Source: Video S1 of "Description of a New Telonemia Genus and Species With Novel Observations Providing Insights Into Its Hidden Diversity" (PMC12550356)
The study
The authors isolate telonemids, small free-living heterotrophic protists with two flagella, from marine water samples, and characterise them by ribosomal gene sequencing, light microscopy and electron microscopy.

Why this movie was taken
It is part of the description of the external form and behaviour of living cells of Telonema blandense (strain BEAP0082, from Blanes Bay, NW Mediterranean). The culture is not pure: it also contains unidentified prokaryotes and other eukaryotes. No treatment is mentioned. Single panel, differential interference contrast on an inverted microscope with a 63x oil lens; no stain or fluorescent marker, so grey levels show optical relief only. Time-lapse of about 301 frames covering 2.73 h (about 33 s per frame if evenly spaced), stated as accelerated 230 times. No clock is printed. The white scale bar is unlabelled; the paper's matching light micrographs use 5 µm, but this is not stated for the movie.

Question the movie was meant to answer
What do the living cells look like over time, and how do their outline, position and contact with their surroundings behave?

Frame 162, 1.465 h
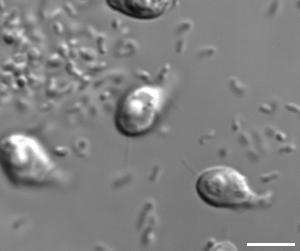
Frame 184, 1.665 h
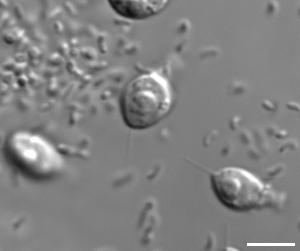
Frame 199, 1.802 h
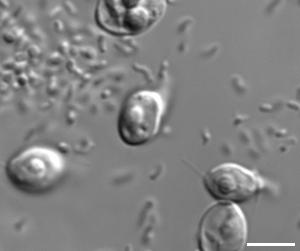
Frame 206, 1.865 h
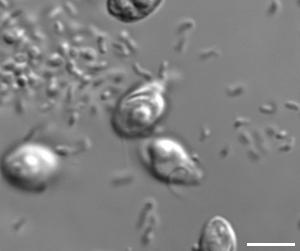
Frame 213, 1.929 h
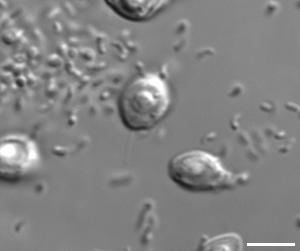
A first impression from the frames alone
A thread of changing length stays straight and pulls the cell surface into a beak. At 1.60-1.71 h the rounded end is drawn to a point exactly where the thread joins. The exposed thread is straight and clearly longer than at 0.08-0.46 h, while its far end is nearly fixed. A thread that stays straight at different lengths suggests an elastic or retractable strand under tension, such as a thin pseudopodium or membrane tether. An attached flagellum of fixed length would need to slide or bend out of view. The frame-like body cytoskeleton known in telonemids makes a local point load on the cortex notable.

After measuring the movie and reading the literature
Anchoring thread lengthens as tethered cell moves
In one tiny marine flagellate, the hair-thin strand that moors its round end roughly doubles in visible length as the body shifts around a nearly fixed spot; whether the strand pulls on the cell was not tested.

Two things come first. The claimed pull on the cell surface was not confirmed: in the frames in question the sharpness of the pole does not follow thread length (rho 0.06, n=21, and 0.30, n=13). And force, recoil and internal structure cannot be tested in this movie.

The lower Telonema blandense cell is moored by a fine thread from its rounded pole. Its visible length changes: in 76 traced frames of this one cell, of two with labelled threads, it ran from about 1.5 to 3.3 µm if the bar is 5 µm. It was 2.4 µm in frames 14-26, 1.7 in 32-47, 2.0 in 156-173 and 3.1 in 180-189, so it goes up and down. A profile without a length cap gave the same four lengths, and a parallel control line was empty. The far end stayed within about 3.4 px (median), part of which is field drift of 2-3 px, and a thread reappeared near that spot after the cell had moved across it. Tip shifts of 5-10 px also occur. At frame 180 the body jumped about 19 px and the thread swung round without stretching.

The thread is mostly straight but bends near frames 22-28 and 177-179. The beak is visible at 180-189, yet the outline is as sharp at 14-26. The link between a sharper pole and a longer thread holds only in 8-47 (rho -0.70, n=39), with shared measurement error.

Tilt alone is unlikely: it needs about 59 degrees and 2.8 µm of depth, while contrast is level along the thread and ends abruptly. Hiding under the body is not excluded. A flagellum is unlikely because flagella leave from the other end. Growth, membrane flow and elasticity cannot be separated.

The paper has already named the structure: Video S1 and Fig 4e call it a pseudopodium, 0.7-5.6 µm long, apparently for attachment. SEM Fig 5g has an unlabelled strand that may be the same. T. papanine has a 2.2-10.7 µm counterpart (PMC8924772). What remains new is one thread's length over time about a nearly fixed spot.

The second cell's thread is anchored too, but its length was not testable. Neither other movie repeats the behaviour (0 of 2). A focus series, or cutting the thread and watching for recoil, would decide.

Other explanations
1. Fixed-length strand foreshortened by tilt (about 8% as main cause). Against: needs about 59 degrees and 2.8 µm of depth, yet contrast is level along the thread and ends abruptly in all four epochs. For: contrast is a little lower in shorter epochs (4.7-5.5 vs 6.5). No focus series, so not excluded.
2. Fixed-length strand partly hidden under or over the body (about 10%). For: the body rotates and sits over the anchor at times; single-plane DIC cannot exclude it. Against: the thread meets the outline at the rounded edge in every traced epoch.
3. Attached flagellum (about 2%). Against: flagella leave from the rostrum end (Figs 4d, 5g), and the authors label the thread pseudopodium. No axoneme data.
4. Retraction fibre or extracellular strand and not an active pseudopodium (about 10%, overlaps the main reading on length). For: persistent spot; bacteria at the far end in frames 84-122. Nothing here separates it.
5. Beak from active shape change or rotation (about 60% for the beak alone). For: same angle at 14-26, no angle-length link in 156-192, body rotates at 180. Against: the insertion lies within 5 degrees of the sharper end of the left outline (5th-percentile angle) in 40 of 41 frames checked, but also in blunter epochs, so this shows place and not pulling.

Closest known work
PMC12550356 (opened): same cell and thread, named an attachment pseudopodium, with a length range across cells. Left as new: one thread's length over time about a nearly fixed tip.
PMC8924772 (opened): Telonema papanine, motionless cells with a thin 2.2-10.7 µm posterior pseudopodium used for substrate attachment in old cultures. Nearest independent result; same kind of structure and role, no time course in the passages read. It also proposes contractile adhesive fibres that reshape the corset in Arpakorses, a non-tether route to shape change.
PMC12676123 (searched inside): no match.
PMC8230032, PMC11900186 (abstracts only, not opened): leukocyte tethers and retraction fibres in unrelated cells.

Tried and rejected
Unseeded line search locked on to bacteria and the cell edge. Seeded search with long reach ran into a bacterium and gave false ~52 px lengths. Both discarded. The search used starts from hand seeds and is limited to about 9 px beyond the seed length; the uncapped contrast profile with a parallel control line then gave the same epoch lengths, though along lines from the same traces. The first beak angle was spoiled by mask leaks. Upper-cell measurement yielded 9 frames and a set end point, so it is not used for length. Beak-follows-length was tested within epochs and not supported in the claimed window. Frame differences show no identical repeated frames; field drift was measured, 2-3 px.

